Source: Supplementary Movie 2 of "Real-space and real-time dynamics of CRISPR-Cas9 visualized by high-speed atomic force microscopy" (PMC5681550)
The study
The authors use high-speed atomic force microscopy (HS-AFM, tapping mode, in liquid, room temperature) to film single molecules of purified Streptococcus pyogenes Cas9, alone, with guide RNA, or with guide RNA and DNA. There are no cells and no fluorescent labels.

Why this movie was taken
It shows wild-type Cas9 pre-assembled with a 98-nt guide RNA, without DNA, on APTES-treated mica (AP-mica), in buffer with KCl and EDTA; a separate movie shows Cas9 without RNA. Three representative molecules are filmed. The opening card reads 41 × 39 nm², 0.2 s/frame, × 5 speed; whether these values hold for all three clips is not certain. Clips are 62×59, 70×67 and 66×55 pixels. Colour reports height: dark is low, bright is high. A clock in seconds is printed at top left and reads 19 s in the last frame; it probably restarts for each clip. Title cards are not data.

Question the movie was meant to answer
What shape does the Cas9–RNA complex have on the surface, and how does that shape behave over time?

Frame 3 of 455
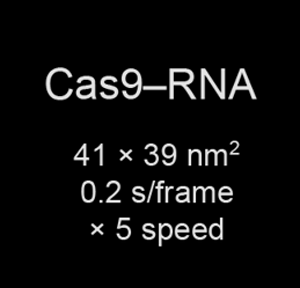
Cas9 is a bacterial defence nuclease, a single protein of about 160 kDa folded into two lobes. The recognition (REC) lobe grips the guide RNA and, later, the RNA–DNA hybrid; the nuclease (NUC) lobe carries the HNH and RuvC cutting domains and the PAM-interacting domain. The guide's spacer segment specifies the target, while its repeat:anti-repeat duplex and stem loops anchor it to the protein. Structural work shows that guide binding swings the REC lobe into a new arrangement, opening a central channel for target DNA and pre-ordering the PAM-reading site and the guide's seed.

This experiment probes that loaded, searching state. With no DNA present there is nothing to cut, and EDTA removes the Mg²⁺ that catalysis needs. Positively charged AP-mica probably holds the complex partly through RNA phosphates, which may limit some motions. The question is whether RNA locks the lobes into one stable shape or leaves them flexible, as the Cas9-only movie allows one to compare. At 0.2 s per image, faster domain motions would be averaged or distorted.

No molecule is visible yet: this is the title card, so the complex's shape and behaviour remain unknown here.

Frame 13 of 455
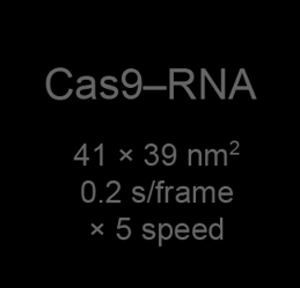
The Cas9–RNA complex is still not in view. Only the title card is fading, so this interval says nothing about how the protein or its guide behaves, and the fade is not a change in molecular height.

Crystal structures put the guide-loaded complex at roughly 10 nm across, so a single molecule should fill about a quarter of the width of a 41 nm field, enough to judge its overall outline and perhaps its lobes, though probably not individual guide stem loops. If the guide braces the REC and NUC lobes against each other, the molecule should keep the same outline from scan to scan, even if it drifts or rotates on the mica. If the lobes stay loosely hinged, their spacing and the overall shape should keep changing. Steady shape would still need care, since adhesion to the surface could also hold the lobes still.

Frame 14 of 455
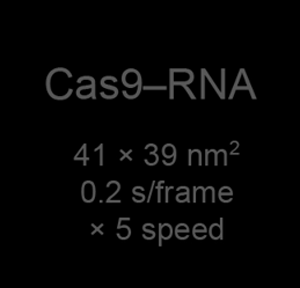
The Cas9–RNA complex has still not appeared: the title card is one step dimmer and no surface or molecule has been imaged, so this interval adds nothing about how the guide shapes the protein. The two readings set out earlier, a guide-braced pair of lobes or a loosely hinged pair, both remain open until the first molecule is scanned.

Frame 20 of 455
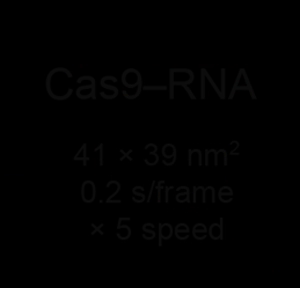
The Cas9–RNA complex has not yet been imaged. The title card has almost faded out and no mica surface or molecule has come into view, so this interval carries no information about how the guide arranges the REC and NUC lobes.

One point will matter when the first molecule appears. Each image takes about 0.2 s, whereas single-molecule fluorescence work on Cas9 has reported domain rearrangements on timescales from milliseconds to seconds. A constant outline would therefore mean that the two lobes keep the same average arrangement over seconds, while smaller or faster movements, such as shifts of the HNH domain, could still go on unseen beneath it. Both the guide-braced and the loosely hinged readings remain untested.

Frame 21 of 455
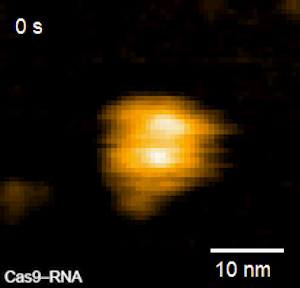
A single Cas9–RNA complex now sits on the mica as one compact body, with no gap separating two lobes. That is what a guide-braced REC and NUC pair would look like, but one image cannot show whether the shape lasts. Two high points about 4–5 nm apart, joined by a slightly lower saddle, crown the particle, and a lower shoulder tapers from one end. The peaks may be parts of the two lobes, but they could equally be domains of one lobe, and the shoulder could be a thinner protein domain or protruding guide RNA.

The complex spans roughly 17–18 nm, so my earlier estimate of a quarter of the field was too small; the finite tip probably broadens it. One flank is ragged from scan line to scan line, which could mean a mobile edge or the tip tracking poorly as it descends. The small, low objects nearby are unidentified, perhaps free RNA or protein fragments.

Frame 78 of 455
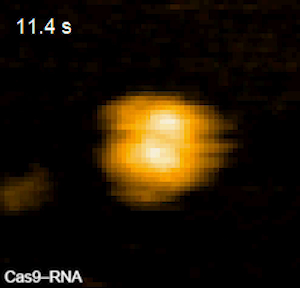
The guide-loaded Cas9 keeps one compact architecture for 11.4 s, which favours the reading that RNA braces the REC and NUC lobes together. The two high points stay about 3–5 nm apart, mostly near 4 nm; they almost merge at times, as at 4 s, but no gap opens between separate lobes. A hinge swinging widely over seconds should have changed the spacing or outline far more; smaller or faster movements could still be averaged out.

The edge of the complex is already moving. The low shoulder slants to one side at 0.8 s, juts out beneath the peaks at 1.8 s, about 4 nm from its earlier line, and has drawn back close to the body by 4 s; at 11 s it leans sideways again. A shift this large within a second is more than ragged scan lines would give, so a thin domain or exposed guide RNA probably moves there.

The whole complex neither wanders nor turns appreciably, so it is firmly adsorbed, and adhesion remains a rival explanation that RNA-free Cas9 on the same surface could test. The ragged flank stays on the same side, along the scan lines, making poor tip tracking likelier than a mobile edge there.

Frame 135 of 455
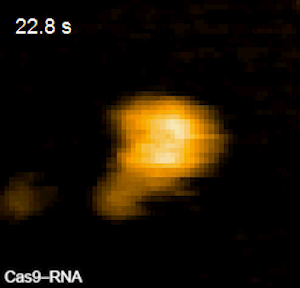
The RNA-loaded Cas9 keeps its core closed while a peripheral part keeps moving. The two high points stay mostly about 4–5 nm apart, merging briefly at 18 s, and no cleft opens, extending the case for braced lobes to 22.8 s.

The low shoulder behaves like a flexible, tethered appendage. It projects at 13.2 s, is blunt at 15.2 s, projects again at 17.2 and 18.4 s, and is barely visible at 19 s, only 0.6 s later. It returns as a rounded knob by 20.8 s and now reaches roughly 5 nm beyond the core. These are repeats of the movement seen in the first seconds, which makes noise unlikely; thermal swinging or intermittent sticking to the mica would explain them.

Its low height would suit exposed guide RNA, such as stem loops or the distal spacer, which is disordered in a crystal structure of the complex. A mobile protein domain, or a loose fragment binding repeatedly, remains possible. The neighbouring low object stays separate, so it is not the source. Because this part moves, adhesion is not immobilising the whole complex, though it may still pin the core.

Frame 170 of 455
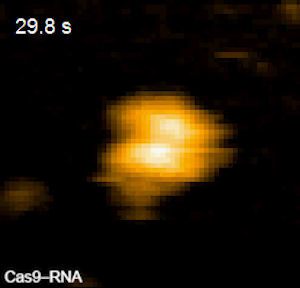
The Cas9–RNA complex keeps its core braced while its tethered appendage swings through a wide arc, strengthening the flexible-appendage reading. The low projection leans toward the neighbouring object at 22.8 s and, less extended, at 24.8–26.4 s, with central positions in between. It crosses beneath the peaks to the opposite side by 28.6 s, smears back toward the neighbour at 29.0 s, trails to the opposite side again at 29.4 s, and is central at 29.8 s. Its end thus ranges over about 8 nm while its base stays on the core, making a loose fragment that repeatedly binds less likely. Reversal within about 0.4 s suggests thermal swinging, perhaps with brief sticking to the mica.

Such reversals take only two images, so the appendage probably visits many positions unseen. It is also sometimes cut off or shifted at a single scan line, as expected if it moves faster than 0.2 s, although tip dragging could contribute. Exposed guide RNA or a mobile protein domain both remain possible.

The peaks stay mostly about 4–5 nm apart. Their saddle fills at 26.4 s and their relative heights vary, but no cleft persists, so small core movements remain possible without lobe separation.

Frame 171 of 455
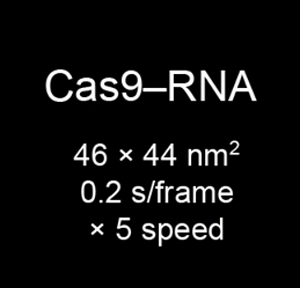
The first Cas9–RNA complex was still a compact body with two close peaks and its low appendage when its recording ended at 29.8 s. Its disappearance is an edit to the next title card, not detachment or disassembly, so nothing new is learned about the complex in this interval.

A second molecule can test what one could not. If guide RNA braces the REC and NUC lobes, another complex should also stay closed, even if it lands in a different orientation and shows different peaks. If surface adhesion pinned the first core, a molecule held differently might open or change shape. A recurring mobile appendage would suggest a normal part of the complex, such as exposed RNA or a flexible domain, rather than a contaminant or damage peculiar to the first molecule.

The card gives 46 × 44 nm² at 0.2 s per image, about 0.66 nm per pixel as before, so sizes and speeds should be directly comparable.

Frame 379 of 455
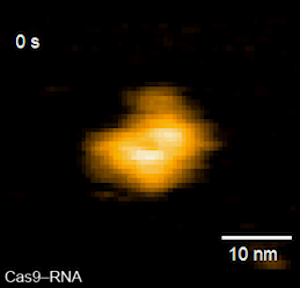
In the second recording two Cas9–RNA complexes probably sit side by side, and each stays a closed body for its full 23.4 s. Each body covers about the same raised area as the whole first complex, roughly 105–115 nm² against 108 nm², and each often shows its own two peaks about 4–5 nm apart. One molecule with its lobes pulled apart is therefore less likely, though not excluded.

The pair is mobile while each body stays compact. Their centres close from about 13 to 10.5 nm between about 6.4 and 10 s and part again to 14 nm by 11 s. One body turns by about 60° between 16 and 17 s, turns back by about 19–20 s and turns again by 21 s. A body that turns on the mica without opening argues that internal bracing, not adhesion alone, keeps it closed. Low material moves around both and bridges the gap at times, perhaps guide RNA or peripheral domains; a small low piece beside the turning body separates at about 10.5 s.

The third recording, 43 nm wide at 0.25 s per image, opens with another single closed body. Its peaks lie about 4 nm apart; a low, blunt projection reaches roughly 4 nm beyond the core, and a broader, higher wing spreads from one flank. The sharp notch between the peaks falls at a scan line, so it may be tip error.

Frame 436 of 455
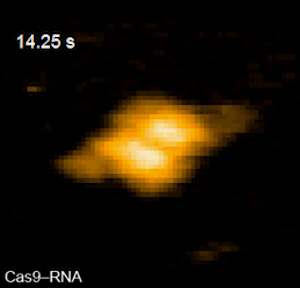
This Cas9–RNA complex also keeps one closed core while its low periphery rearranges, so both behaviours now recur in a separate recording. The two peaks stay mostly about 4–5 nm apart over 14.25 s, but the core is not fixed. From 3.5 to 4.5 s the line joining the peaks tilts by about 40°, their spacing narrows to just over 3 nm, and the low projection at the end gives way to a shoulder on the flank; all three are restored by about 5 s. Five successive images agree, so tip error is unlikely. The outline does not turn with the peaks, so domains probably shift reversibly within the closed body rather than the whole complex simply pivoting. The saddle also fills at 9.5 s and shows again by 9.75 s.

The flank wing stretches and retracts repeatedly: it is long at 1.25 s, at 8.5 s and again at 13.75–14.25 s, when it reaches roughly 5–7 nm out. On the opposite side, a fainter low object appears beside the upper peak at 9.25 s, stands apart at 10 s, and touches the complex in most images from 10.5 s. It may be a loose piece of RNA or protein that docks, rather than a second appendage; a thin tether too low to see remains possible.

Recovery of the same shape after such a shift favours internal bracing, although surface adhesion could still contribute.

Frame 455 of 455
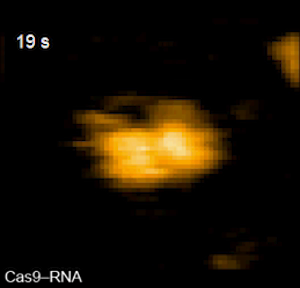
The Cas9–RNA complex ends as a single connected body, but its core rearranges in the last two seconds, so the bracing is not complete rigidity. The line joining the peaks keeps roughly the same tilt until about 17 s, then lies about 20–40° flatter from 17.25 s. The peaks spread to about 7 nm at 17.75–18 s, when the lower peak loses height and a notch bites in between the two halves. They close to about 3 nm by 18.5 s, nearly merge at 18.75 s, and stand about 5 nm apart at 19 s, with the lower peak broken into small highs. The saddle between the halves stays high throughout, so this may be a brief, partial loosening of the body that closes again. A pivot on weaker surface contacts could add to it, and tip error could add to the splitting.

A taller object appears at the edge of the field at 17.5 s, just after the change begins. Nearby low objects hold their places, so drift of the scan does not explain it; whether another particle disturbed the complex or the tip is unknown.

The faint low object beside the upper peak fades at 15.25 s, touches the complex again from 16 to 17 s and stands apart from 17.25 s, in nearly the same place, as a loose piece that docks would do. The opposite projection merges into a higher wing, and at 19 s thin extensions surround a low pocket, perhaps mobile RNA or a domain sampled between scan lines.

Overall, guide-loaded Cas9 looks like a compact core with a flexible periphery. Whether RNA causes that closure requires the RNA-free comparison.

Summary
Cas9 carries a guide RNA that specifies its target. Crystal structures show that guide binding rearranges the REC lobe relative to the NUC lobe and prepares the protein to read DNA. Here DNA is absent and EDTA removes Mg²⁺, so the movie probes only the loaded, searching state.

The first complex stayed one compact body for 29.8 s. Its two high points stayed about 3–5 nm apart, while a low, tethered projection extended, shrank and swung, across about 8 nm between 22.8 and 29.8 s. The second recording, 23.4 s long, probably shows two complexes side by side: each stayed closed, though they moved together and apart and one turned by about 60°. The third recording showed one complex for 19 s. Its peaks tilted by about 40° and returned between 3.5 and 5 s, and from 17.25 s its core rearranged, the peaks spreading to about 7 nm and closing again within a second.

A compact core with a mobile edge would suit a protein braced by RNA, with some RNA or protein left free.

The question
On AP-mica, Cas9–RNA is a compact particle with two close high points and a lower periphery, and it keeps this general shape for tens of seconds. Frames 21–170, 216–333 and 379–455 show this in three recordings. The periphery can reverse within about 0.4 s (frames 164–168), and the third core shifts reversibly (frames 393–398 and 448–455), so stable does not mean rigid.

The RNA-free molecules on the same kind of surface (Supplementary Movie 1) behave differently. They split into several small highs, spread, bend and regroup, and two of them resembled themselves over time clearly less than the first and third RNA-loaded complexes did. This supports guide RNA as the cause of the stable shape, although RNA could also strengthen adhesion.

The peaks look two-part, but they cannot be assigned to REC and NUC, and tip broadening blurs the true outline. A compact particle here also need not be the closed crystal form: cryo-EM of Cas9–guide RNA without DNA found only an open arrangement, and guide-loaded Cas9 may reach both (PMC9189902).

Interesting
1. The first complex swings a low appendage from its first seconds while its core holds still. It could be exposed guide RNA, such as the distal spacer or stem loops, or a peripheral domain. I am fairly sure that it moves, but unsure what it is. Truncated or extended guides, or a tag on one guide end, should change its length or position.

2. The third complex shifts its peaks and recovers (3.5–5 s), then partly spreads and closes (17.5–18.5 s). Domain movement within a loosely braced body is likeliest for the first event. Confidence is lower for the second, because a taller object appears at the field edge at about the same time and the tip may split the lower peak. Crosslinked lobes, which should abolish the shifts, and faster scans could test this.

3. In the second recording, neighbouring complexes draw together and part while one of them turns without opening. Chance diffusion on the mica is likeliest, but the low material between them could be RNA tethering the pair. Confidence is low; RNase treatment or dilution would help.

4. A faint low object appears beside the third complex at 9.25 s, touches it on and off, and stands apart from 17.25 s. It could be a contaminant, a fragment or loose RNA that docks. Tagged guide RNA would help identify it.

